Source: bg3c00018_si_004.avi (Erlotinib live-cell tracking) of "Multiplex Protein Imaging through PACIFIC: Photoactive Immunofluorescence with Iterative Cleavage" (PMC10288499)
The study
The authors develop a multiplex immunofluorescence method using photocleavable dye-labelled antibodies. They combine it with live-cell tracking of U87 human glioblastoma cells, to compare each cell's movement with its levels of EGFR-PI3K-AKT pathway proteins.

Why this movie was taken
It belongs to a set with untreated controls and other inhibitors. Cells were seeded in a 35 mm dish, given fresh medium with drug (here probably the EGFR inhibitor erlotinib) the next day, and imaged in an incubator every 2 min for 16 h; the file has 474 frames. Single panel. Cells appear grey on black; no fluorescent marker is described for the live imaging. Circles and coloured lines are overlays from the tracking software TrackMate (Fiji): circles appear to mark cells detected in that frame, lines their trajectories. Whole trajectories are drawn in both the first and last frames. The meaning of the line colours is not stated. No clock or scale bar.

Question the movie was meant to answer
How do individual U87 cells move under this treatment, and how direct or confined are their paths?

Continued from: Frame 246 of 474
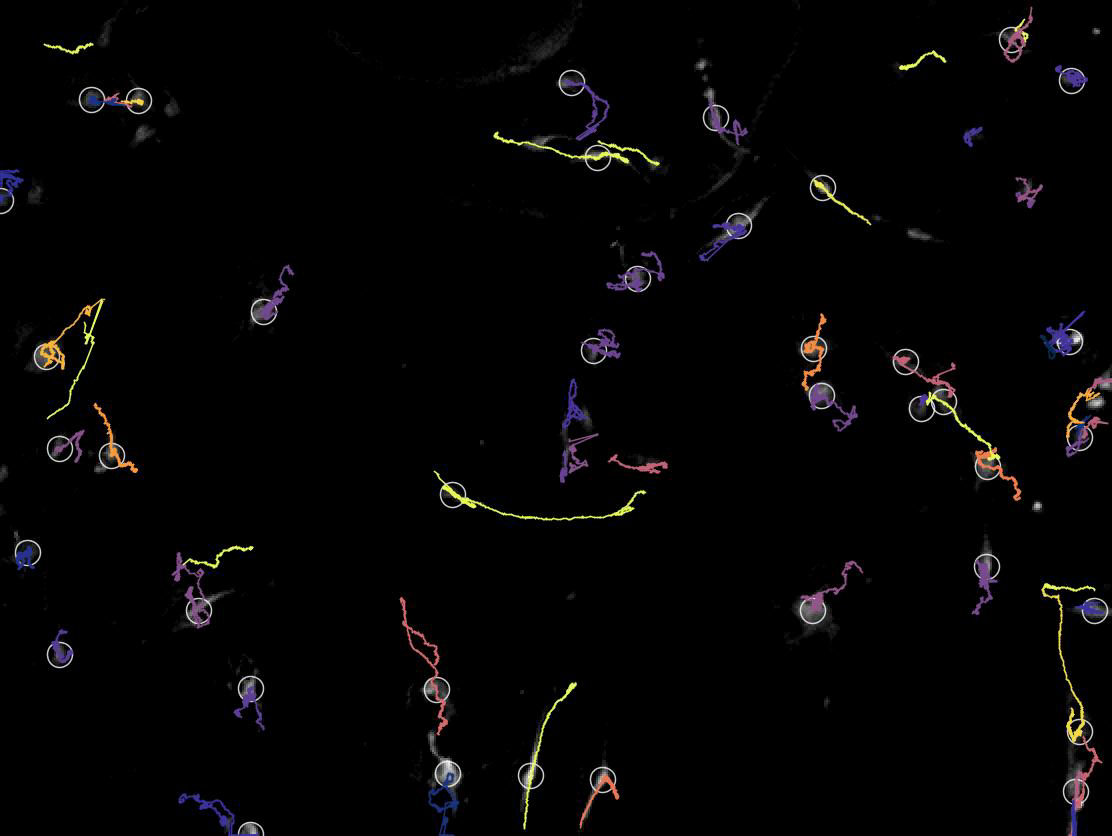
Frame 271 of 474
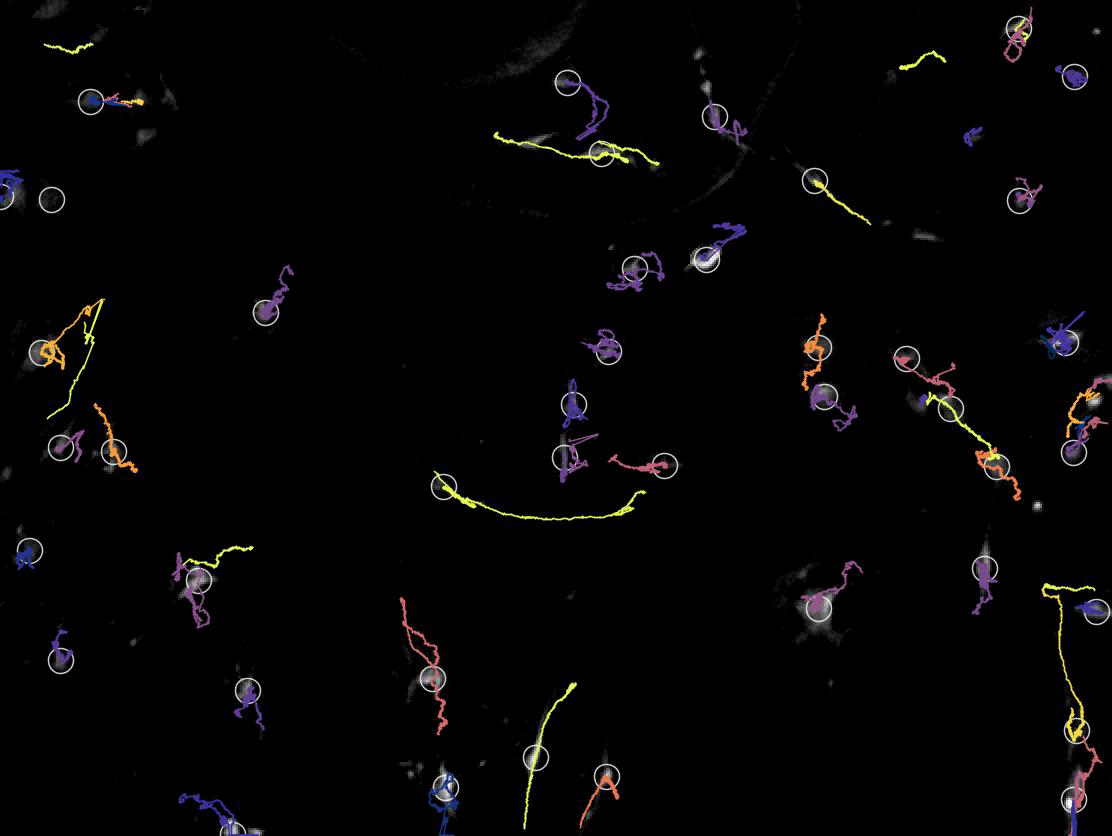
The sudden change here is contractile: the bright spindle cell below the separating daughters stays stretched until the last few minutes, then collapses within a single 2-minute step into a compact body near its lower-left end, about one and a half body widths away. The opposite end probably lost its adhesions, so myosin tension and elastic recoil snapped the cell toward the end still attached. That speed favours abrupt release; mitotic rounding could still be what loosened the adhesions, and no daughters are visible yet.

The compact cell at the bottom loses its curved process about 20–25 minutes in, leaving bright fragments where it lay. It is briefly round, then puts out short processes, so rounding there again looks reversible.

The broad cell at lower right of centre throws out wide, curved sheets by mid-interval, then partly pulls them back around a nearly stationary body, so competing fronts still cancel out. The lower-left cell advances about a body width while its thin processes fade, perhaps by rear release.

The bottom-edge cell creeps on again, and the long-arc cell barely moves. Of the close pair right of centre, the right-hand cell glides about half a body width away; the other loses its detection but stays visible, so the pair has not merged back into one cell.

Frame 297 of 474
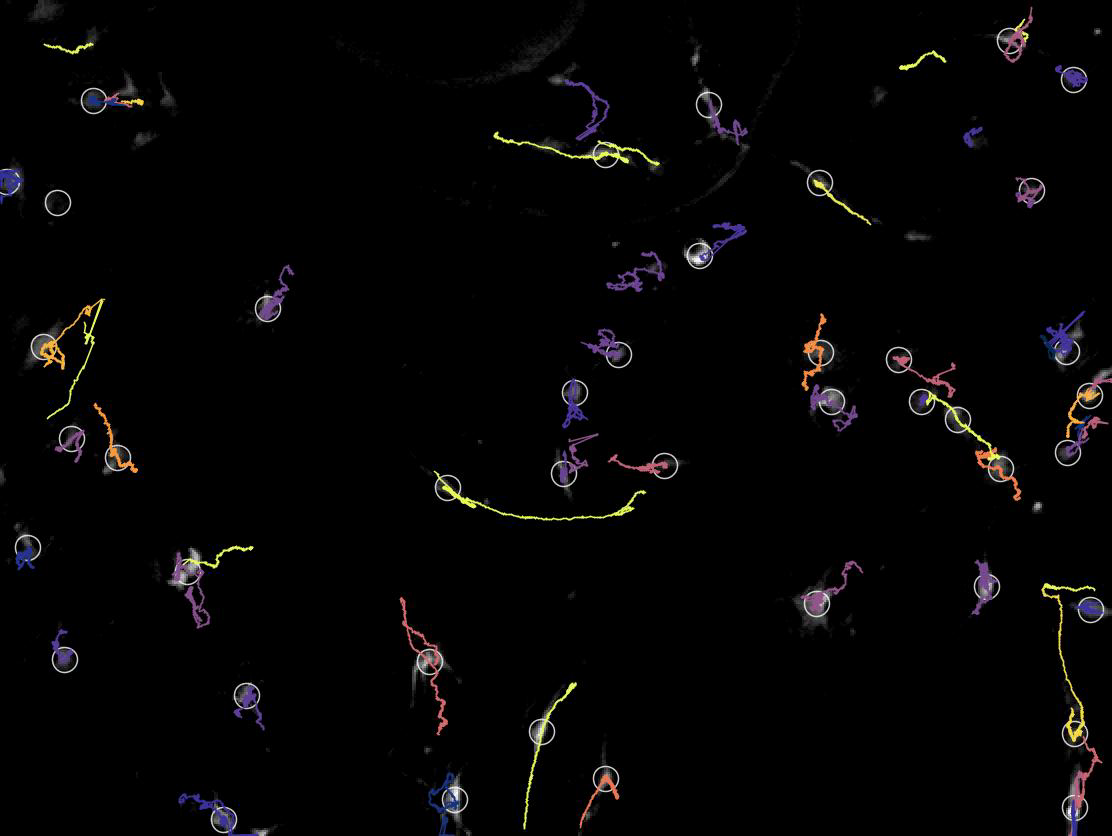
The clearest event is probably another mitosis, in the confined cell at left whose path ends beside a straighter one. Within about 8 minutes it contracts into a bright, compact body, and it stays round for nearly 40 minutes. It then broadens, and at the end shows two adjoining bright lobes. The order and timing fit mitotic rounding, a held metaphase and early cytokinesis; in a related glioblastoma line, rounding to chromosome segregation takes about 50 minutes [PMC8306299]. Separate, re-spreading daughters would confirm it.

At far right, a compact bright cell broadens from the start and within about 25 minutes becomes two elongated bodies drawing apart along one line, probably daughters, though one cell lengthening and pinching is possible.

The spindle cell that collapsed earlier stays bright and compact for the whole 50 minutes without regaining its processes. This makes simple recoil less sufficient and mitotic rounding or weak adhesion more plausible, though no pair shows. The bottom compact cell is elongated again, still without daughters.

A cell in the lower centre advances by less than a body width while curved arms trail on both sides, probably adhesions being released slowly. The bottom-edge cell resumes its steady advance of about a body width. Right of centre, the spindle that left its dim neighbour glides slowly on. The long-arc cell remains stalled.

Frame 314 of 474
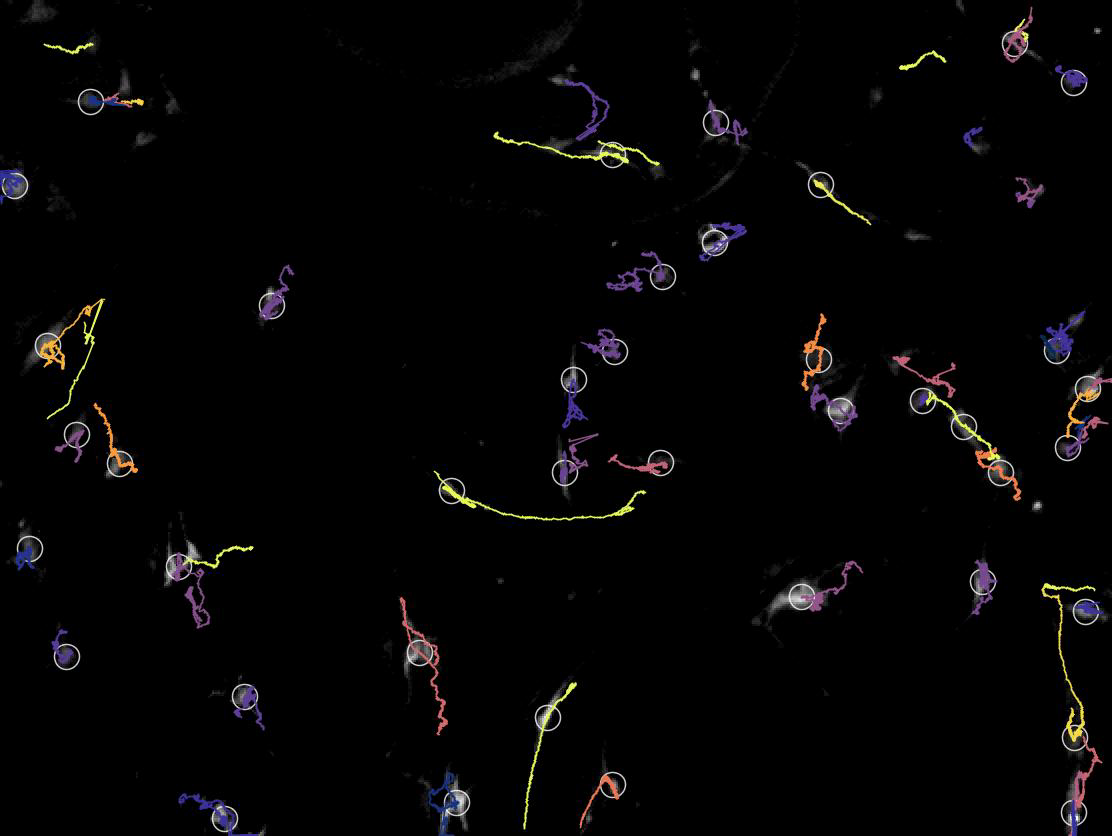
A cell that had been probing in many directions now breaks symmetry. The broad cell at lower right of centre starts with sheets all around it, but from about 12–16 minutes it gathers them into one bright, curved extension to its lower left, while its body shifts less than a body width the same way. One Rac-driven front probably outcompetes the others as rear contractility rises; whether it becomes a run remains to be seen.

The probable mitosis at left gains support: its two lobes draw slightly apart and grow thin processes, as daughters would when rebuilding adhesions after cytokinesis.

The collapsed spindle cell also changes, after about an hour as a ring. Its outline opens on one side within about 8 minutes, and by 12–16 minutes a second, somewhat smaller ring-like body lies against the tracked one and stays there. This makes mitosis followed by cytokinesis the likelier reading, though a large bleb or early re-spreading could still explain it. The tracked body shifts back less than a body width.

The lower-centre cell loses its trailing arms, supporting rear release. The bottom-edge cell keeps gliding, while the long-arc cell stays stalled.

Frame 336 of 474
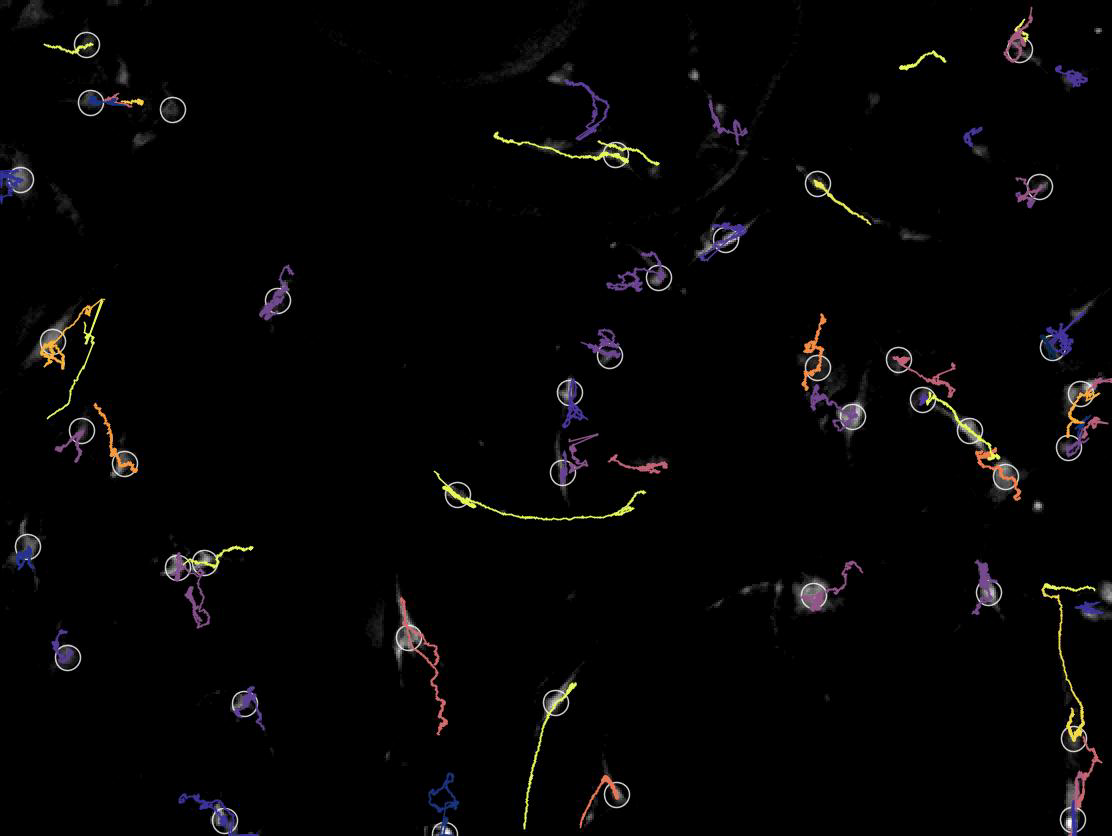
The broad cell at lower right of centre has not turned its single extension into a run. Over about 20 minutes the thick arm thins into a beaded strand, while the body rounds up and shifts slightly the opposite way. Its front probably lost actin protrusion and left an adherent tether, so one winning front did not set its polarity.

The collapsed spindle cell's two adjoining bodies lose their ring shapes and draw out in line, one toward each end of the axis the cell had before it rounded. That is where daughters would be expected, because in other cells the retracting edges guide the division axis [PMC4910015]. The gap between them is not yet clear, so one cell re-extending in both directions remains possible.

The probable division at left gains further support: two bodies are now about a body width apart and tracked separately from mid-interval, one on the straighter path.

The bottom compact cell lengthens, then slides about a body width to the field's edge. The lower-centre cell elongates along its direction of travel as it advances. The bottom-edge cell keeps travelling, and right of centre the slow spindle glides on, now more than two body widths from the dim cell it left. The long-arc cell creeps slightly back along its route.

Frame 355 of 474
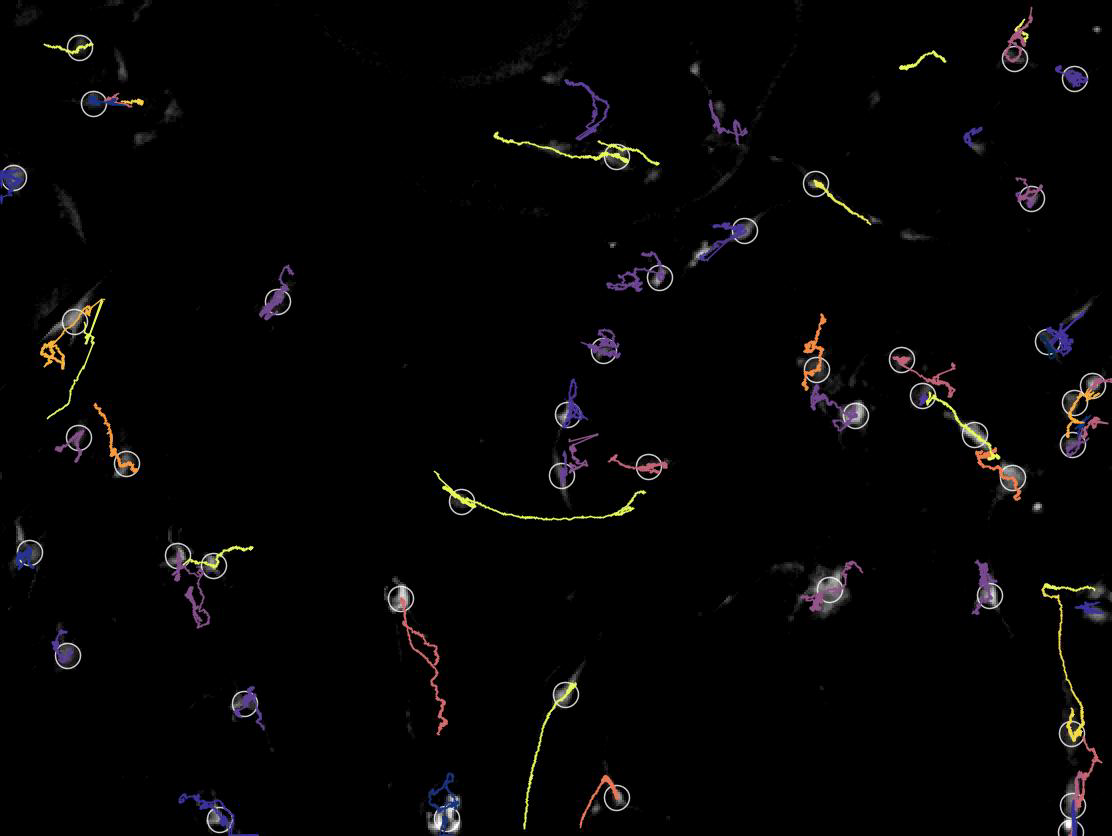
The travelling cell in the lower centre ends its advance in a contraction. It glides along its axis for about 18 minutes, shortens, and by about 26 minutes is a compact, bright body near its former leading end, where it stays. Mitotic rounding is possible, with adhesions dismantled and the cortex stiffened. Sudden rear release would also pull the body forward, but should be followed by re-spreading as one cell.

The collapsed spindle cell now ends as two bodies of similar size, more than one and a half body widths apart with a gap between them, lying along its former axis. Division is therefore probable, with rounding having lasted about an hour; only one of the two is tracked.

The broad cell at lower right of centre re-spreads irregularly while its beaded strand fades and its body shifts slightly away from it. The tether probably loosened, letting protrusion resume on other sides.

The bottom cell comes back into view from the field's edge, bright and ring-like, then looks taller and unevenly lobed; division there is unproven.

At left, an elongated cell starts moving along its axis from mid-interval, about a body width. The probable daughters below it separate slightly, and the long-arc cell stays almost stalled.

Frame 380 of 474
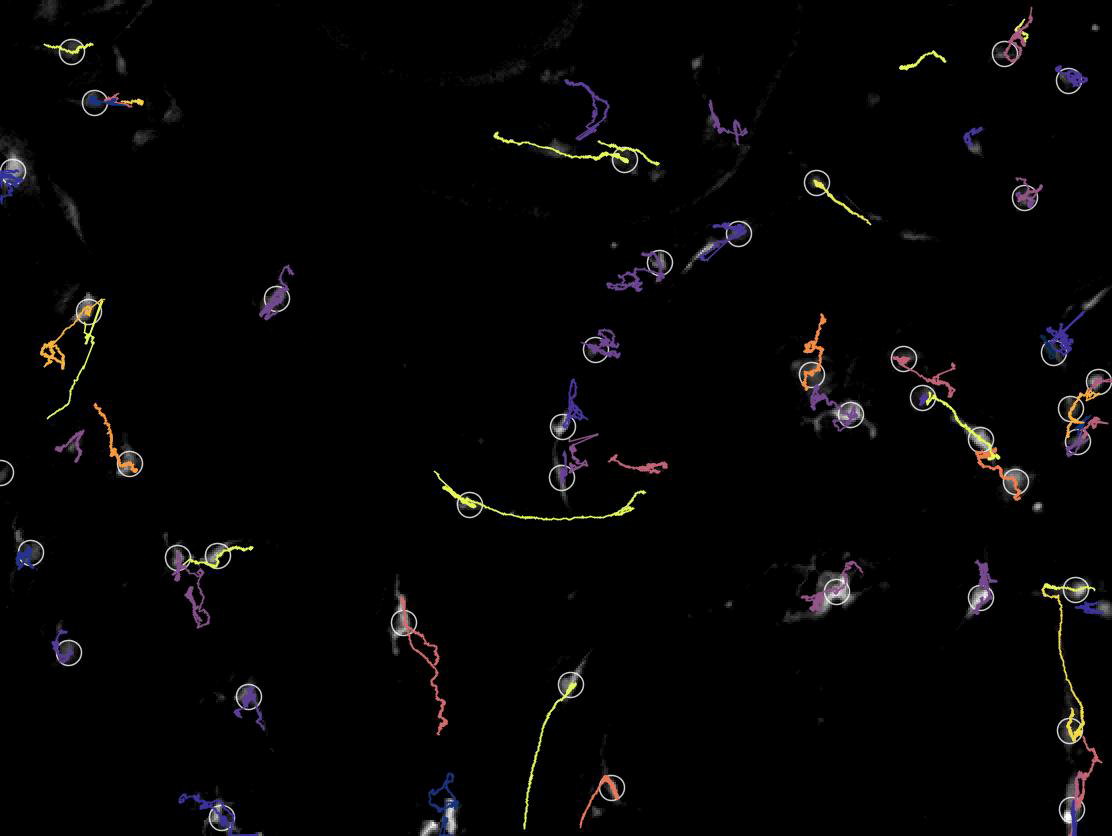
Cells leave the compact state in different ways. The lower-centre cell stays round for about 16 minutes, then opens into two joined masses and by the end is a thin, drawn-out shape, its tracked part about a body width back the way it came. One cell renewing its adhesions would do this; two daughters still in contact would look much the same, so its fate is open.

At left, the elongated cell advances briefly, then pulls in its ends within about 10 minutes and stays compact to the end. Loss of its front could stop it so, but mitotic rounding is equally possible.

A confined cell just above the broad cell, right of centre, extends curved arms on both sides of a nearly stationary body from mid-interval. It is a different cell from the one that rounded repeatedly in the first hours. The broad cell below it keeps probing with irregular sheets. Opposing fronts probably cancel in both.

The bottom cell ends as an elongated body beside a smaller bright one, possibly daughters, but the field's edge cuts them off.

The bottom-edge cell creeps to a halt and the long-arc cell stays almost stalled. At far right, one detection jumps repeatedly to a neighbouring spindle and back, so that path's straight segment is not migration; the spindle is probably the sister left by the earlier split there.

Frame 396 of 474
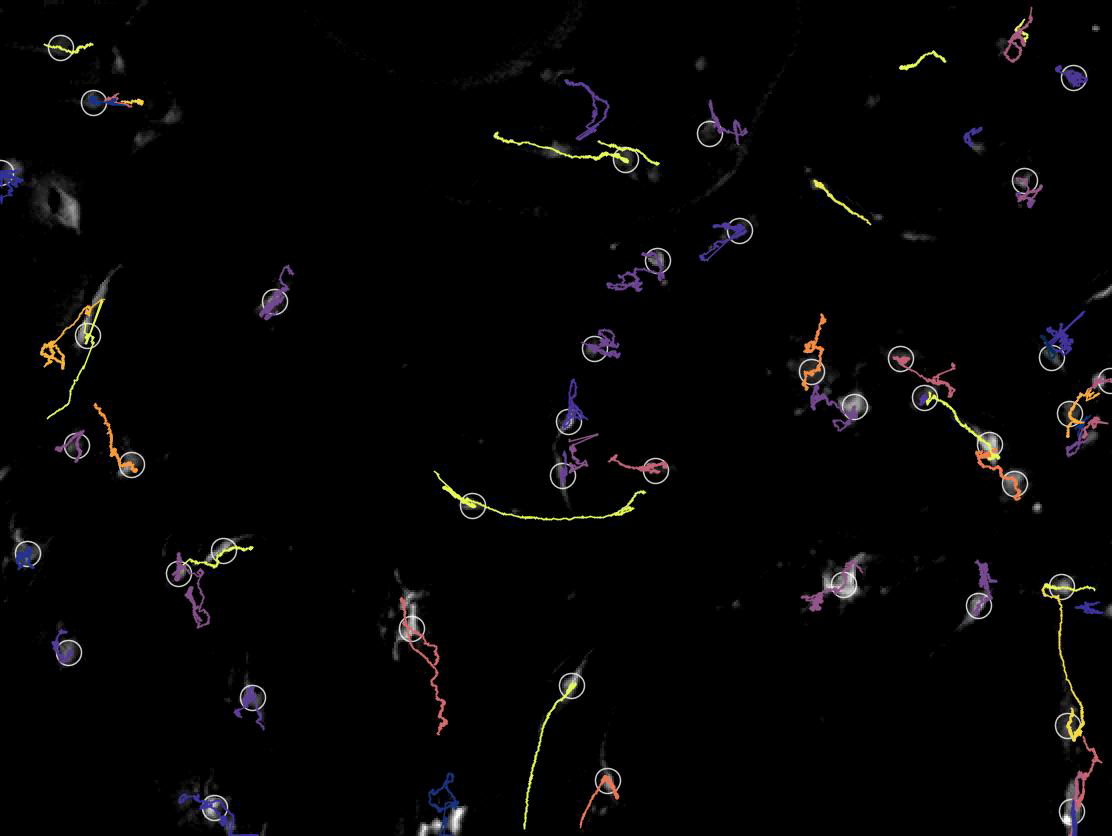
The compact cell at left divides. It stays round for about 16 more minutes, nearly 40 in all, then lengthens into a dumbbell within about 4 minutes. Within about 6 more minutes it is two bodies of similar size joined by a thin waist, each tapering at its outer end, and each briefly detected before one detection is lost. By the end their centres lie nearly two body widths apart along one line. This fits cytokinesis after mitotic rounding, with each daughter protruding away from the other; one cell merely stretching would not pinch into two equal halves. The apparent reversal in that path is therefore one daughter's movement.

Above it, an untracked spindle widens within the last 10 minutes into a broad, bright cell with a dark area beside or within it. It may be thickening as it starts to round.

The lower-centre cell becomes irregular and brighter from mid-interval, so its thin form did not restart a run. In the upper centre, the untracked member of the collapsed cell's pair dims and loses its long process within about 20 minutes, probably by flattening. The probable daughters further down the left side separate slightly more, while the long-arc cell stays stalled.

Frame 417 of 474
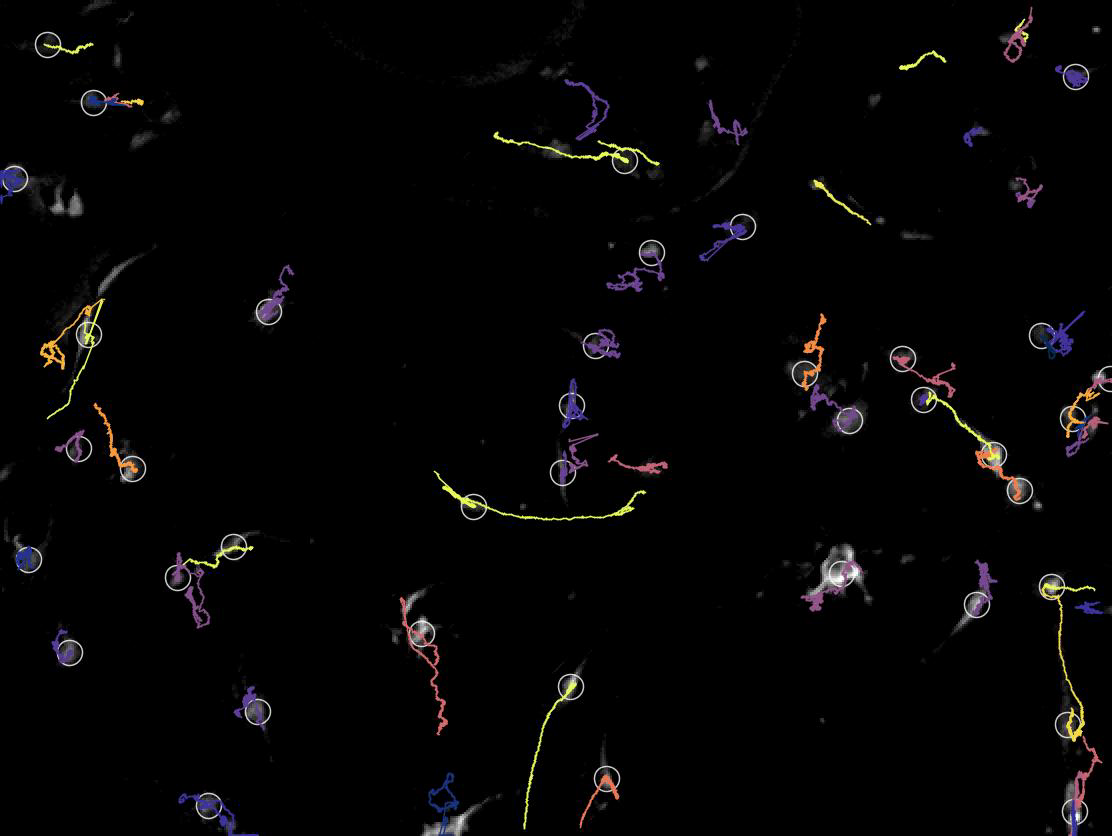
Another cell divides. The untracked broad cell at upper left becomes a bright, rounded body and stays so for nearly 30 minutes, then within about 6 minutes gives way to two bright, adjoining lobes that persist to the end. The widening seen before was thus probably a cell entering mitosis, not lateral spreading. Separation and re-spreading would confirm it.

Below it, the two daughters at left keep parting: the tracked one stays in place, while its untracked sister slides away as a thin, curved spindle and opens a clear gap.

In the lower centre, the drawn-out cell also comes apart. By about 30 minutes a curved spindle lies free of the compact tracked body, about a body width from it. With the earlier rounding, this makes a division probable, although it took well over an hour to show and an overlapping cell is possible.

The broad cell at lower right of centre raises arms and curved sheets on its upper side while its body shifts by less than half a body width, so one side may be gaining dominance again. The bottom cell sends out a long tapered process and no longer looks clearly paired. The long-arc cell remains stalled.

